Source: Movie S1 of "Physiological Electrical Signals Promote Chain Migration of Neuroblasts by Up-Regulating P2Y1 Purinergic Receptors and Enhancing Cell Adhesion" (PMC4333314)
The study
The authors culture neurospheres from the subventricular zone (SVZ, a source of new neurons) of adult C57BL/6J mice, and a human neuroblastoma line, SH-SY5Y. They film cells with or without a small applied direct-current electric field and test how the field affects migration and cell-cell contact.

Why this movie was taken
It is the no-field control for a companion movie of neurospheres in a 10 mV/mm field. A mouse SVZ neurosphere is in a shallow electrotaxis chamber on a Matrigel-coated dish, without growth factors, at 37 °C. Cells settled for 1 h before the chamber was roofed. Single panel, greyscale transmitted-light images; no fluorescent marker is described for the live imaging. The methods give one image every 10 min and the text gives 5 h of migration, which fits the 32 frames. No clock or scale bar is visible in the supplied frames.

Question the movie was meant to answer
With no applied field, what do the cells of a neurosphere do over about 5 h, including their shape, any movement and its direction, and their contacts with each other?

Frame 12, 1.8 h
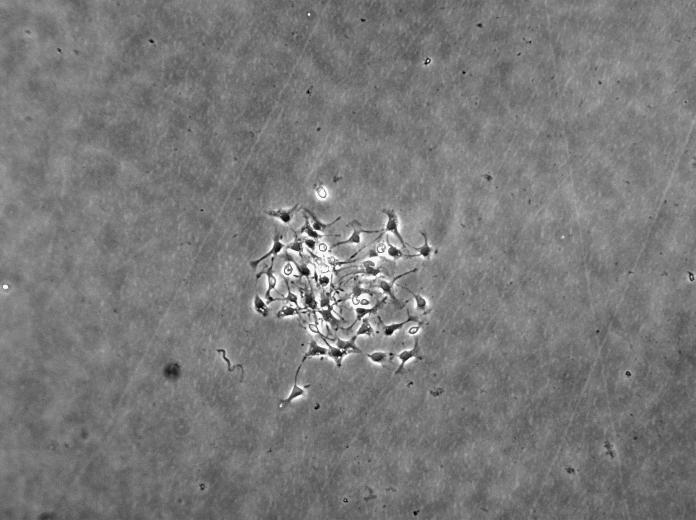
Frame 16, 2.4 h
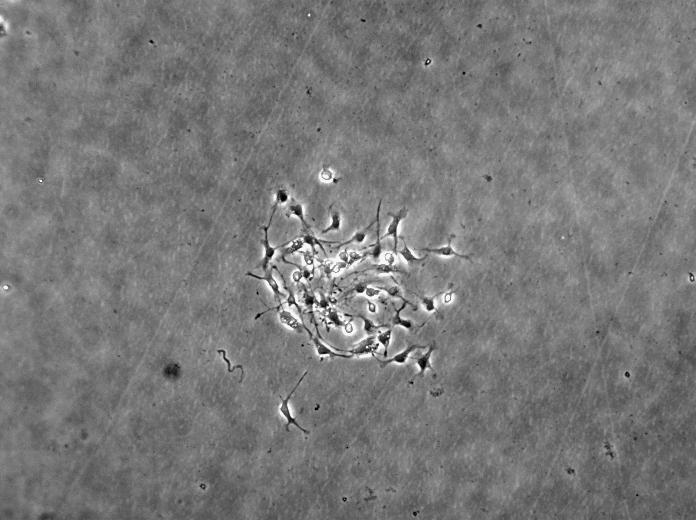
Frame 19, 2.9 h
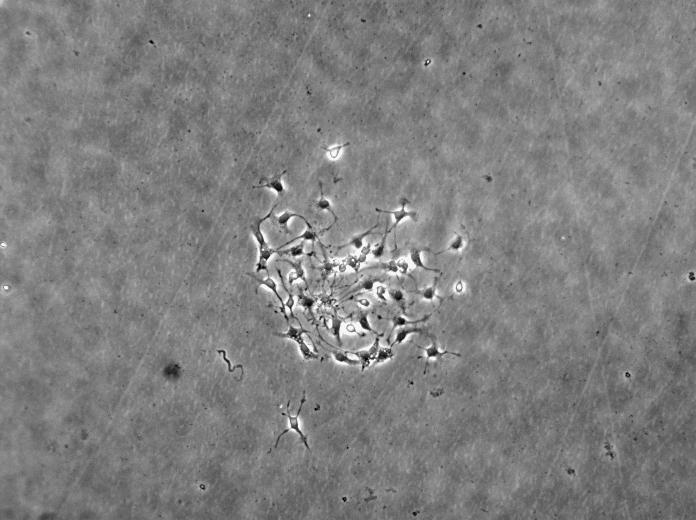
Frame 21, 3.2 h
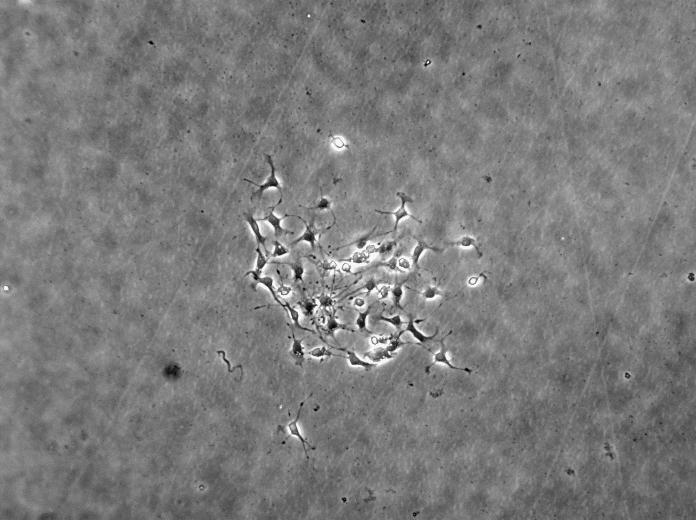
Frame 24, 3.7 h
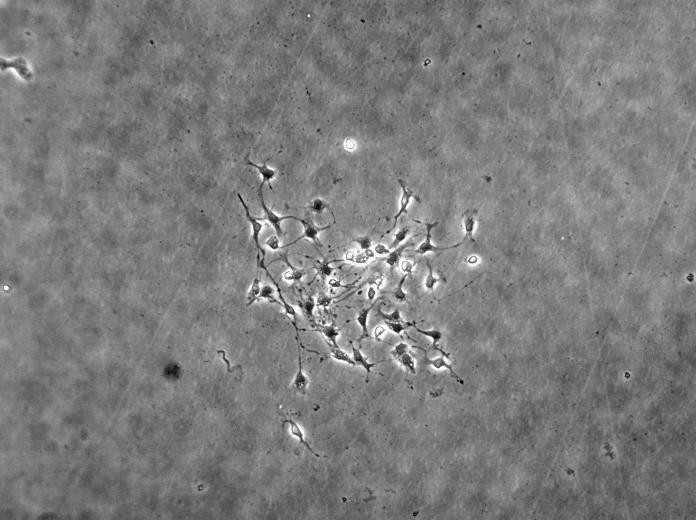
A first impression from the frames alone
A second cell retraces the first migrant's route about two hours later. Seen: the first migrant leaves the lower edge at 1.5-1.9 h, moving straight outward and then bending toward the left. At 3.5-4.0 h the second migrant's body passes through nearly the same positions, to within about a body width, makes the same bend and reaches the first cell. The first tether had already let go by 2.4 h. It ran at an angle to this route, so the follower was not simply sliding on it. Known: moving cells can leave membrane, matrix or retraction fibres that guide others. Inference: an invisible trail, or a cue from the parked first cell, may guide the follower. A groove or patch in the Matrigel would give the same result. The earlier notes saw the two cells meet but not the shared path.

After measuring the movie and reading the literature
Second cell briefly retraces an earlier cell's path
Once in one control movie, a cell leaving a ball of mouse neural cells took nearly the same short bent path as a cell about two hours before it, but a speck on the dish at the bend, threads along the route, the waiting first cell and plain chance are all untested possible causes.

The first reader's sighting is real, as one event: 1 pair of cells in 1 of 3 testable movies. After registration, a cell that leaves the lower edge at frames 22-27 passes along nearly the same line as the one that left at frames 10-14, mean separation 4.4 px, well under a body width, and bends left at the same point about 2.1 h later. Drift between the passages is under 1 px.

The cause is untested. No deposit was stained, no leader removed, and attraction to particles was not measured. Three facts weaken the trail reading. First, a small bright particle lies at the end of the bend from frame 1, before any cell came near. The leader's process is on it as the leader turns, both tracks pass within 1 px, and the follower later returns. A shared landmark could give the shared bend, though a second particle nearby drew neither body. Second, the claim that the first tether ran at an angle is only partly true. At frame 12, and at frames 16-17 in its lower part, the thread lay within about 6 px of the follower's later path; nearer the rim it was oblique. Third, the parked leader kept processes in the corridor and the follower met one at about frame 26. Against that cue, the upward process at frames 19-22 lay to the right of the route, and the follower turned left. It did not reach the leader's body: it ran past, then turned back.

Simulated walks from the same start matched as well in 2-11% of runs, before allowing for the choice of this pair. A colony-wide test found no excess re-entry of vacated ground: 1.04 here, 0.88 in S2, 0.94 in S6, with wide intervals. This event's sector gives 1.4, but other sectors reach 1.7, so the test is weak. A cruder version had suggested re-use and was rejected.

In S6, under a field, a second cell joins a parked first cell but finishes off its track. That looks like joining a neighbour. No second focused no-field sphere was available.

The paper does not report this; its track plots reset every cell to one origin. Footprint following is established in MDCK cells and membrane-track following in cancer cells. My judgement: a true but single coincidence of paths, most simply from shared exit, landmark and chance. A decisive test needs many spheres on clean coating, labelled membranes and removal of the leader.

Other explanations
Parked leader or its processes as the cue (about 22%): FOR, leader processes extend toward the rim at f17-25 and the follower meets one at about f26; in S6, 1 follower leaves the same rim at f16-20, is at about (154,332) at f21, roughly 10 px off the first cell's track, and joins that cell's process (by eye). AGAINST, at f19-22 the leader's upward process lay 5-21 px to the right of the follower's later path, while the follower turned left and ran past the leader.
Deposited matrix, membrane or tether remnant as a trail (about 10%): FOR, the 4.4 px match and the thread lying on the route at f12 and f16-17. AGAINST, no clear residue at f18-21: path contrast was 12.8 against 3.5-8.1 on parallel strips, but was already highest, 9.6, before the leader crossed; the follower left the leader's path at f28; no excess re-use over the colony; 0 of 2 other movies. An unlabelled trail cannot be seen in phase contrast.
Groove or scratch (about 5%): fine streaks run upper right to lower left, but measured texture is weakly oriented (coherence 0.24) at 112 degrees, against about 135-140 degrees for the bend.
Pure chance: 2-11% for this one pair before correction for selection; included in the leading mix.
Drift artefact: excluded, under 1 px between passages.

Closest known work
Nearest opened: PMC8257581 (passages read): MDCK cells leave long-lived footprints of fibronectin and laminin that steer later movement, including a second batch plated on conditioned substrate. Same: visited ground is preferred. Differs: epithelial cells, micropatterns, many cells, matrix stained. What is left as new is only the possible extension to SVZ neurosphere cells, from 1 pair and with no deposit shown.
PMC10431708 (passages read): fibroblasts leave membrane tracks that cancer cells follow. Differs: cell types, labelled tracks.
PMC10198726 (passages read): leader neural crest cells remodel fibronectin into a scaffold for trailing cells. Differs: embryo and model.
PMC3367809 (passages read): model of follow-the-leader chains; an open path alone was not enough.
PMC3990830 (passages read): rodent neuroblasts in 3D Matrigel, mouse cells tending to chain; returned passages have no retracing.
PMC9091308 (abstract only): breast cancer cells use vesicle trails.
Eight searches found no delayed retracing by an SVZ neurosphere cell, but they cover titles and abstracts only.

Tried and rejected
A first revisit test matched only for radius gave 1.65 (main), 2.05 (S2) and 0.98 (S6) at a 6-frame gap, apparently showing path re-use in two; it was confounded because vacated ground lies next to cells. Matching also for distance to present and recent cells removed the excess. Path contrast could not show a residue because the strip contains older objects. Spot brightness was not used: it faded by f7-11 and returned at f12, when the field also jumped. Not run: whether cells visit particles in general more than empty ground.

